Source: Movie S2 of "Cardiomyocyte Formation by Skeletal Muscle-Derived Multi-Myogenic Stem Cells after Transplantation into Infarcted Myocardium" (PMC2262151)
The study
The authors isolate CD34+/CD45− cells ("Sk-34 cells") from the spaces between fibres of mouse skeletal muscle. They test how these cells behave alone, alongside embryonic heart muscle cells, and after transplantation into infarcted rat hearts.

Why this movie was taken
It belongs to the culture experiments done before transplantation. Cardiomyocytes from E14-16 DsRED-transgenic mouse embryos (5×10^5 cells/cm2) were cultured in glass chamber slides with freshly isolated Sk-34 cells from GFP-transgenic mice (1.5×10^5 cells/well) for 6 days, with medium changed daily. The large round body is a cardiomyocyte sphere, an aggregate from this co-culture and not a clone of one cell. The smaller round cells beside it are not identified. There is one panel, apparently transmitted light, so the orange tint probably does not report DsRED or GFP, and the two cell types cannot be told apart by colour. Frame interval, playback speed and scale are not stated; about half the frames are duplicates.

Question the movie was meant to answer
Does the sphere move or change shape during the recording, and if so, where, how regularly, and how do its parts move relative to one another?

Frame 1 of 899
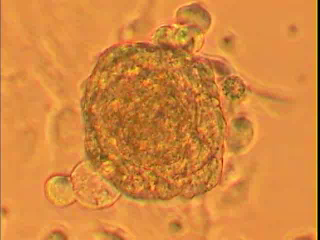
The embryonic heart cells here have gathered into a compact, multicellular sphere, probably held together by cadherin adhesions strong enough to round the tissue up. Its crowded interior transmits little light, while curved, nearly concentric contours near the margin suggest flattened cells wrapped around a denser core. Smooth, rounded cells or blebs cling to two sides, and blurred, elongated cells appear to lie in another plane, perhaps on the glass; none can be assigned to the cardiac or Sk-34 population.

From other work, embryonic cardiomyocytes often beat without nerves. Pacemaker currents and calcium cycling depolarise some cells, calcium entry triggers further release from the sarcoplasmic reticulum, and sarcomeres shorten. Gap junctions pass the depolarisation to neighbours, so a well-coupled aggregate contracts as one, whereas poor coupling leaves separate regions beating at their own times. The recording asks which this sphere does, if it beats at all. Passive cells attached to it would merely be tugged along.

For now the sphere looks cohesive, with a continuous, slightly lobed border and no sign of falling apart. One still cannot show whether its muscle is relaxed, shortened or quiescent, so this outline serves only as the reference for later shape changes.

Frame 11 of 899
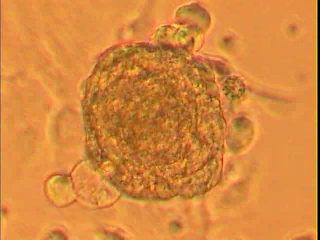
The sphere's muscle probably twitches once during this interval and has nearly relaxed by its end. The interior stays almost unchanged at first. By frames 7 to 8 its texture has rearranged: the paired folds inside one flank fade and a dark crease sharpens beneath the opposite shoulder. By frame 11 those folds have reappeared, although the core's fine pattern has not fully returned to its starting state. The attached cells and the glass stay in similar focus, which argues against a stage or whole-field focus shift, though the core may be moving in depth.

The deformation is mainly internal but does reach the border. The pair of round cells on the lower flank is carried about 2% of the sphere's width along with the tissue and comes back, while a round cell beside the opposite flank is nudged slightly outward. Some of the border is thus drawn in while another part bulges, as expected when shortening muscle redistributes a nearly constant volume. If this is a beat, calcium-driven sarcomere shortening followed by calcium reuptake would explain the rapid, largely reversible change. One episode cannot establish a rhythm, or show whether the core and rim have separate pacemakers.

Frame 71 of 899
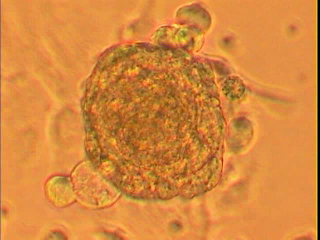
The sphere's muscle finishes settling soon after frame 11 and then rests through frame 71. The core's fine pattern has returned by about frame 17 and shows no further deformation. The paired folds inside the flank keep their place and spacing, and neither the border nor the clinging cells move appreciably.

This return to a stable arrangement supports the earlier reading of a twitch that relaxes, rather than cells crawling or rearranging. If so, calcium has probably been pumped back into the sarcoplasmic reticulum and out of the cells, letting the sarcomeres lengthen while elastic tissue restores the core. Any pacemaker cells may be drifting slowly back toward threshold, but membrane voltage and calcium are invisible here.

The first twitch lasted only about ten frames, and no second one follows in the next 55 or so. The sphere therefore pauses for several times the length of a twitch, though one twitch and one pause do not yet give a rhythm.

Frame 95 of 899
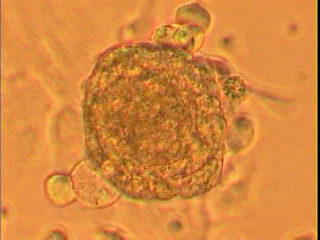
The sphere's muscle probably twitches twice here, with the same deformation each time, so the first episode was not an isolated event. By frame 75 the dark crease beneath the upper shoulder has formed and the folds inside the opposite flank have blurred. The tissue is partly relaxed at 79 and back near its resting pattern at 83 and 87. The crease returns at 91, peaks by 93, and at 95 the core is still recovering.

These two twitches are only about 17 frames apart, whereas the first came some 67 frames before this pair. The pause was thus followed by two contractions in quick succession, and the timing is already uneven.

Repeated distortion and recovery of the same folds suggests that the same contractile cells are recruited by each depolarisation, then stretched back by elastic tissue. Core and flank change together at this sampling, which fits gap-junction coupling, although a short conduction delay would be missed. The border again moves by only a small fraction of the sphere's width, so shortening is mostly internal. One short interval and one long one cannot say what sets the timing.

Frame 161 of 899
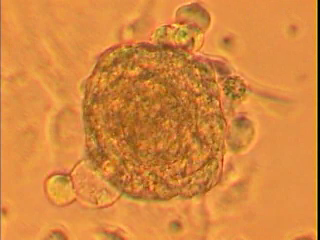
The sphere's muscle finishes relaxing from the last twitch, rests until about 139, and then contracts twice. The folds inside the flank are clear and the core keeps its resting pattern from about 101 to 139. At 141 the dark crease forms beneath the upper shoulder, the flank folds blur and the clinging pair is drawn along the flank. By 149 the tissue is almost fully relaxed. A second twitch peaks near 159, and at 161 the muscle is already relaxing, with the folds and core still blurred.

This is a second close pair, again about 17 frames apart, after a pause of roughly 50 frames from the twitch at 93. The gaps so far, near 67, 17, 50 and 16 frames, are close to whole multiples of the shortest one. A pacemaker that fires steadily but often fails to excite the muscle could produce that, as could cells that fire in pairs and then fall silent; neither voltage nor conduction is visible.

The recovery to the same arrangement favours elastic recoil between contractions, with no lasting rearrangement of the cells.

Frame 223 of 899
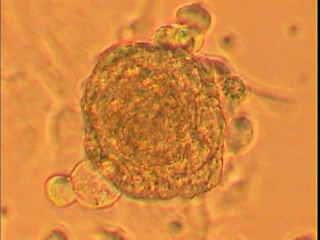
The sphere's muscle relaxes soon after frame 161 and then rests through 223. By about 167 the paired folds inside the flank are sharp again and the core has its resting pattern, which holds for the following 55 frames. That quick return suggests that the calcium behind the twitch at 159 was cleared within about ten frames.

The border beside the clinging pair sits slightly farther out now than at 161, and the pair has moved with it while specks in the surrounding field stay put. This flank is drawn in a little by each contraction, probably tugging its attached cells passively, and is released as the muscle relaxes.

The twitches at 75 and 93, then 141 and 159, are close pairs separated by pauses, and the present pause is another long one. Its length already rules out a beat on every short interval. An immature pacemaker that falls silent after two impulses would fit, and so would a steady one whose impulses fail to spread.

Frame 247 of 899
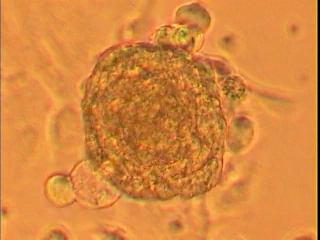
The sphere's muscle contracts twice, probably driven by repeated pacemaker firing. At 227 and again at 243 the dark crease forms beneath the upper shoulder, the paired flank folds blur, and a small bright body in the rim beside the clinging pair fades. By 231 the folds are returning, 235 and 239 look rested, and 247 resembles 231, still partly relaxed. Shortening takes under four frames; recovery takes roughly four to eight, consistent with calcium removal and elastic recoil.

This is the third close pair, after 75 and 93 and after 141 and 159, and its members are again about 17 frames apart. The pause before it lasted about 68 frames, close to four of these short intervals. The second contraction of the pair is about as strong as the first, so the muscle has recovered its ability to shorten within 17 frames.

Core, flank and inner rim deform at the same sampled moments, suggesting they are electrically or mechanically coupled. The border shifts only about 2% of the sphere's width, drawn in near the clinging pair while the opposite flank bulges slightly.

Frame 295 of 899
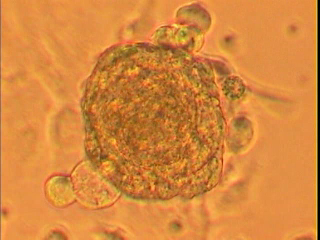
The sphere's muscle finishes relaxing after the twitch at 243 and then rests for about 45 frames. By 255 the core has its resting pattern, the paired flank folds are sharp and the bright body in the rim beside the clinging pair is distinct again. All of them stay that way through 295.

A third twitch at the short 17-frame spacing would have fallen near 260, and others near 277 and 294, yet the muscle stays at rest throughout.

All three pairs, at 75 and 93, 141 and 159, and 227 and 243, have now been followed by a pause. The pacemaker cells may fall silent after a short burst, or their impulses may intermittently fail to spread; contraction alone cannot separate these. No smaller, local twitch shows where the missing beats would have been, so any impulse that did arise did not visibly shorten even part of the muscle. The unchanged folds suggest the pause involves no structural rearrangement.

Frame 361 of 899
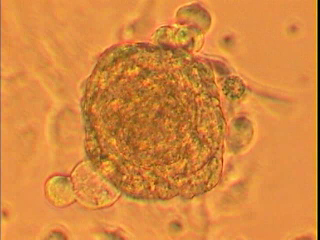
The sphere's muscle contracts as another close pair and then rests. The first twitch comes just after the interval opens: by 299 the dark crease is beneath the upper shoulder, the paired flank folds are lost and the clinging pair has been drawn along the flank. The tissue is nearly at rest by 305. At 317 the crease is back, the folds are lost and the bright body near the clinging pair has faded. By 328 the resting pattern has returned, and it holds through 361. The core's fine texture blurs while the clinging cells stay sharp, suggesting that shortening cells shift the core in depth as well as sideways.

This is the fourth pair, with its members again about 17 to 18 frames apart. The pause before it lasted about 55 frames, slightly more than three short intervals, so a clock that is steady underneath would have to run a few frames late here. A pacemaker that fires twice and then falls silent for a variable time fits more loosely but needs no such exception.

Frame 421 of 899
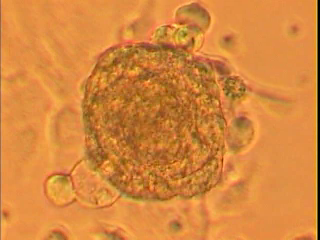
The sphere's muscle contracts three times in this interval. It twitches at 365 and again at 385, a close pair, and then alone at about 419. Each time the dark crease returns beneath the upper shoulder, the paired flank folds and the core's fine texture blur, and the bright body near the clinging pair fades. Between the pair, at 381, and from about 393 to 415 the tissue is at rest. At 421 it is already relaxing.

The pair is about 20 frames apart, a little wider than earlier ones, and the next twitch follows about 34 frames later, close to twice the short interval and the shortest pause so far. Pauses therefore vary roughly between two and four short intervals. Intermittent conduction from a fairly steady pacemaker could give such steps, and so could a pacemaker whose rests vary.

The same crease and folds change with similar strength each time, suggesting that the same contractile cells are fully recruited even when the timing varies. The border draws in slightly near the clinging pair, so most deformation remains internal.

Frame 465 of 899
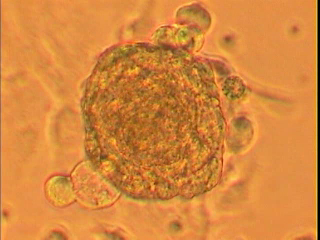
The sphere's muscle relaxes quickly after the contraction near 419, then rests. By 428 the crease beneath the upper shoulder has opened, and the paired flank folds, the core's fine pattern and the bright body near the clinging pair are back. All hold through 465, and the flank border has eased slightly outward. Recovery within about ten frames matches the earlier twitches and suggests that calcium removal and elastic recoil still work at a similar pace.

No partner follows at the short interval: the tissue is at rest at 436 and 443, and no twitch came in the 30 frames before 419. That contraction was therefore single, the first clear exception since the pairs began, so impulses do not always arrive in twos.

The quiet period, more than 40 frames long, resembles the pause after 243. Pacemaker silence and failed conduction remain equally possible, since both would leave the muscle relaxed.

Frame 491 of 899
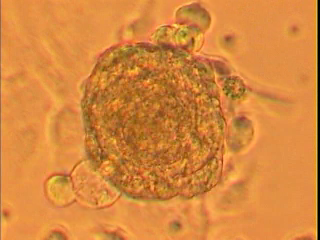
The sphere's muscle ends its pause with two contractions, probably triggered by successive pacemaker impulses. By 469, and again by 487, the dark crease returns beneath the upper shoulder, the paired flank folds are lost and the core's texture smears. The folds are largely back at 474, and the tissue looks rested at 478 and 482. At 491 it resembles 474, with the core's fine pattern still recovering. Each twitch develops within about four or five frames and takes somewhat longer to relax fully, as expected if calcium removal and elastic recoil set the slower phase.

These peaks lie about 17 frames apart, like most earlier pairs, so this short interval recurs even though the pauses vary. The pause from 419 lasted about 50 frames, roughly three short intervals. A fairly steady pacemaker whose impulses sometimes fail to spread would give such steps; a pacemaker that fires in bursts fits too, and the peaks are timed too roughly to decide.

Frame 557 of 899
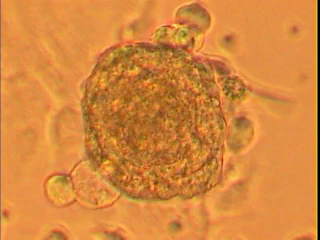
The sphere's muscle finishes relaxing after the twitch at 487, rests, then contracts twice in close succession. The paired flank folds and the core's fine pattern are clear at 502, 513 and 524. At 535 to 537 the dark crease returns beneath the upper shoulder and the folds disappear; by 546 the tissue is back at rest. The second contraction peaks near 553, about 17 frames after the first, and at 557 the muscle is in the last part of its relaxation, with the core still smeared much like the half-relaxed tissue at 491.

The step from 487 to the first of these is about 50 frames, like that from 419 to 469, and close to three short intervals. Most pauses have been near two, three or four such intervals. This favours a steady pacemaker whose impulses often fail to excite the muscle, but the 55-frame pause from 243 to 299 fits less neatly, and bursts remain possible. The same folds recover each time, and the small shift of the border is reversed.

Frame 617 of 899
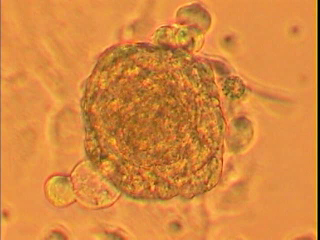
The sphere's muscle finishes relaxing from the twitch at 553 and then rests through 617, with no contraction in between. By 567 the paired flank folds and the core's fine pattern have returned, and both hold to the end of the interval. The border and clinging cells stay in place, so the recovery again looks like elastic recoil without lasting cell rearrangement.

If the pacemaker kept firing every 17 frames or so, about three impulses in a row failed to shorten the muscle. No part of the core, flank or rim makes even a small movement when those impulses would be due, so a failure would have to occur close to the pacemaker, or in cells too few or too deep to be seen. Nor did a contraction appear around 600, three short intervals after 553.

This is one of the longest pauses so far, similar to those before 75 and 227. Bursts of firing separated by silence and intermittent conduction failure both remain plausible.

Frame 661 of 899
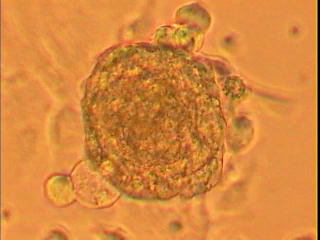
The sphere's muscle twitches twice, with a clear rest between. The first contraction peaks near 621, and by 624 it is already relaxing: the core's fine pattern is smeared while the paired flank folds are only softened, much like the half-relaxed tissue at 491. The resting pattern is back by 632 and holds through 654. The second peaks near 657, and at 661 the muscle is mostly relaxed, with a faint crease left beneath the upper shoulder. The deformation stays mostly internal, with the usual small inward pull near the clinging pair.

These twitches lie about 36 frames apart, roughly two of the short 17-frame intervals, and neither has a close partner. No twitch comes near 639, where one would be due. A regular pacemaker whose impulses fail about every other time would fit, and slightly favours intermittent conduction here, but a pacemaker that simply varies its rate fits too. The pause before 621 lasted about 68 frames, again near four short intervals. The full recovery between twitches suggests calcium is cleared well before the next impulse.

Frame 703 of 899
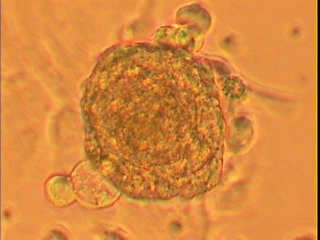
The sphere's muscle completes its relaxation from the twitch at 657 within a few frames, then rests for about 35 frames. By 668 the core's fine pattern and dark central spot, along with the paired flank folds, are distinct again, and all persist through 703. Such quick recovery again suggests that calcium is being cleared and elastic tissue is recoiling.

No close partner follows: a twitch 16 to 18 frames later should have left the tissue deformed or recovering at 675 or 682. Nor does the 36-frame step recur, since the tissue looks rested at 696 and 703. The every-other-impulse failure I leaned toward therefore loses support; a pacemaker of variable rate, or less regular conduction failure, fits better. The border and attached cells keep their positions, so the resting architecture is preserved.

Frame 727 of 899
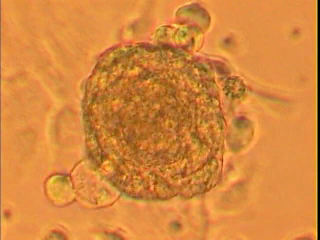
The sphere's muscle ends its rest with a close pair of contractions, probably from two successive pacemaker impulses. The dark crease beneath the upper shoulder forms and the paired flank folds are lost at 707 and again at 723. Four frames after each peak, at 711 and 727, the folds are partly back and the same small ring-like texture shows in the core. The tissue looks rested at 715 and 719, so the sphere retraces the same path as it relaxes, as expected if the same cells shorten and elastic tissue recoils while calcium is cleared. The outer border again moves only a little.

The peaks lie about 16 frames apart, matching earlier pairs, and no clear interval has been shorter. This may reflect the pacemaker's basic cycle, or a recovery time before the muscle can be excited again. The gap from the twitch at 657 is about 50 frames, close to three such intervals, which modestly revives a steady pacemaker with irregular conduction failure, though burst firing remains possible.

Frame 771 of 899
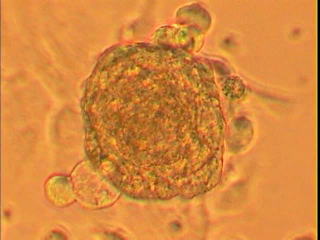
The sphere's muscle finishes relaxing within seven frames of 727, then rests for the remaining 40 or so. By 734 the core has regained its fine pattern and dark central spot, and the paired flank folds are sharp again. All keep their places through 771, as do the border and clinging cells, so the resting tissue shows no lasting rearrangement.

A third twitch at the 16-frame spacing would have fallen near 739, yet the muscle stays at rest there. None of the eight close pairs so far has extended into a third beat: each was followed by a pause of about two to four short intervals. Pacemaker cells may be briefly suppressed after firing in quick succession, or the muscle may refuse the third impulse while a pacemaker keeps time unseen. The tendency of the pauses to fall near multiples of the short interval favours the second idea, and the consistent stop after two beats the first. Voltage and calcium are not visible, so neither can be excluded.

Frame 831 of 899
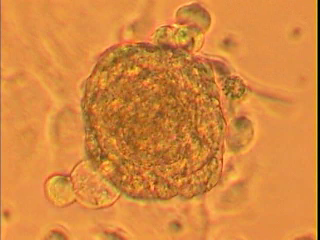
The sphere's muscle twitches three times. The first contraction peaks near 775, just after the interval opens, and by 781 only a slight disturbance of the core's dark central spot remains. By 801 the spot is distinct again. The second peaks near 809; at 811 the core is still smeared and the flank folds softened, much like the half-relaxed tissue at 491. It is at rest by 821, but at 823 the dark crease and blurred folds return in a third twitch, which has largely relaxed by 831. Each contraction shifts the clinging pair by the usual small amount.

The steps are about 52 frames from 723 to 775, then 34, then 14 to 16: near three, two and one short intervals. The contractions at 809 and 823 form another close pair, the ninth. Steps of this kind suit a steady pacemaker whose impulses often fail to spread, though bursts with variable rests are not excluded. The brief twitches relax so quickly that tissue looking rested two frames earlier, as at 821, says nothing about an impulse that is about to arrive.

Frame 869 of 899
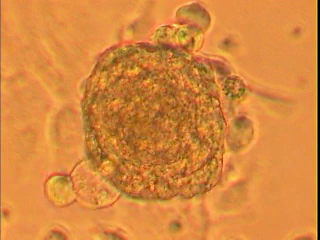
The sphere's muscle rests until about 849, then contracts twice in unusually quick succession. At 851 to 853 the dark crease returns beneath the upper shoulder and the paired flank folds are lost; by 856 it is already relaxing, and by 861 it is nearly at rest. At 863 to 865 it contracts again: the dark central spot and fine core pattern smear out and the bright body near the clinging pair fades. By 869 the spot and most of the core pattern are back. Such fast recovery again fits calcium removal and elastic recoil. The flank above the clinging pair draws in slightly with each, so the pull reaches the border.

The two are only about 12 frames apart, the closest so far, and the gap from 823 to 853 is about 28 to 30, less than two short intervals. The muscle can thus be excited again after 12 frames, so the usual 16 to 18 frame spacing is not simply the limit set by its recovery. This pair also breaks the run of near-whole multiples: the pacemaker may have sped up, or a second site may have fired.

The same crease and folds respond late in the recording as strongly as at its start, so the contractile machinery shows no obvious fatigue.

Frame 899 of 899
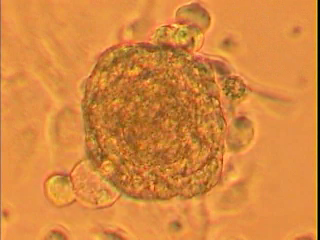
The sphere's muscle twitches again at 879 and once more just before the recording ends. The core is at rest at 874. Five frames later the dark crease lies beneath the upper shoulder and the paired flank folds are lost, and by 884 the folds and dark central spot have largely returned. The tissue is rested around 890, contracts fully at 895, and at 899 is relaxing, with the core smeared and the folds visible again, as in the half-relaxed tissue at 491.

With 853 and 865, these make a run of four contractions about 12 to 16 frames apart with no pause, the longest in the recording. Until now every close pair had been followed by a rest, so the suppression I suspected after two beats is not obligatory. Either more impulses are now capturing the muscle, or the pacemaker itself is firing faster and more continuously; the slightly shorter spacing favours some change in rate.

Overall, the sphere deforms repeatedly but unevenly, with nearly the same strength each time and mostly inside a border that shifts by a few percent at most. Core and flank move together, suggesting electrical or mechanical coupling, without revealing which cell type drives it.

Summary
The sphere behaves as a cohesive piece of muscle that probably twitches on its own. From other work, pacemaker depolarisation triggers calcium release, sarcomeres shorten, gap junctions spread the impulse, and calcium removal with elastic recoil restores the tissue. Only the mechanical result is visible here.

The sphere twitched 27 times. One beat came near frame 7, then close pairs at 75 and 93, 141 and 159, 227 and 243, 299 and 317, and 365 and 385. A single beat followed at 419, pairs at 469 and 487 and at 537 and 553, singles at 621 and 657, a pair at 707 and 723, a single at 775, a pair at 809 and 823, and a final run at 853, 865, 879 and 895. Each developed within about four or five frames and largely recovered in four to eight, with similar strength throughout. Between them the tissue rested completely, for example from 255 to 295 and from 734 to 771. The same folds returned each time, so there was no lasting rearrangement and no obvious fatigue.

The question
The sphere does change shape, repeatedly and reversibly, but does not travel. In each twitch the core smears, a crease forms beneath the upper shoulder and the opposite flank folds blur. The border moves less: it is drawn in by about 2% of the sphere's width near the clinging pair and bulges by a little less on the opposite flank, while the projected area stays about the same. The attached cells are carried along.

Timing is irregular. Twitches 16 to 20 frames apart come mostly in pairs, separated by pauses of about 34 to 68 frames. At the end four beats follow one another 12 to 16 frames apart. The unknown frame interval prevents a rate in real time. Core, flanks and rim deform together to within the two-frame sampling, with no region beating independently; shorter delays would be missed. Which cell type contracts remains unknown.

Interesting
First, until about 823 most intervals fall near one, two, three or four times 17 frames, more neatly than freely varying pauses would. A steady pacemaker whose impulses often fail to capture the muscle would explain this. However, no part of the sphere twitches visibly at the skipped times, the gaps 243 to 299 and 365 to 385 fit poorly, and the final run is faster. Paired firing with variable rests remains possible. In other work, cultures of newborn or fetal mouse ventricular cells also mix short intervals with long pauses, and their site of origin switches often (PMC9541716). My confidence in the spacing is good, in its cause low. Voltage and calcium imaging of every frame, with and without gap-junction blockers, would separate these.

Second, the core deforms strongly while the border moves only slightly. In spheroids of human stem-cell-derived heart cells, outer cells align with the surface while inner ones are more random (PMC7033479). A similar rim could restrain this core, or shortening may occur mostly in depth. I am confident of the contrast, not its cause. Fast three-dimensional imaging, stiffness mapping and staining for sarcomeres and collagen would test it.

Third, the smooth round cells stay attached and move with every twitch; the outermost of the clinging pair keeps its size, so it looks carried rather than contracting. In the companion movie of Sk-34 cells alone, a single round cell twitches rhythmically while its neighbours barely move, so round shape does not rule out contractility, and Sk-34 cells cannot be excluded as contributors to the beat. Their identity here is unknown. DsRED and GFP imaging, viability dyes, connexin staining and dye transfer would help.

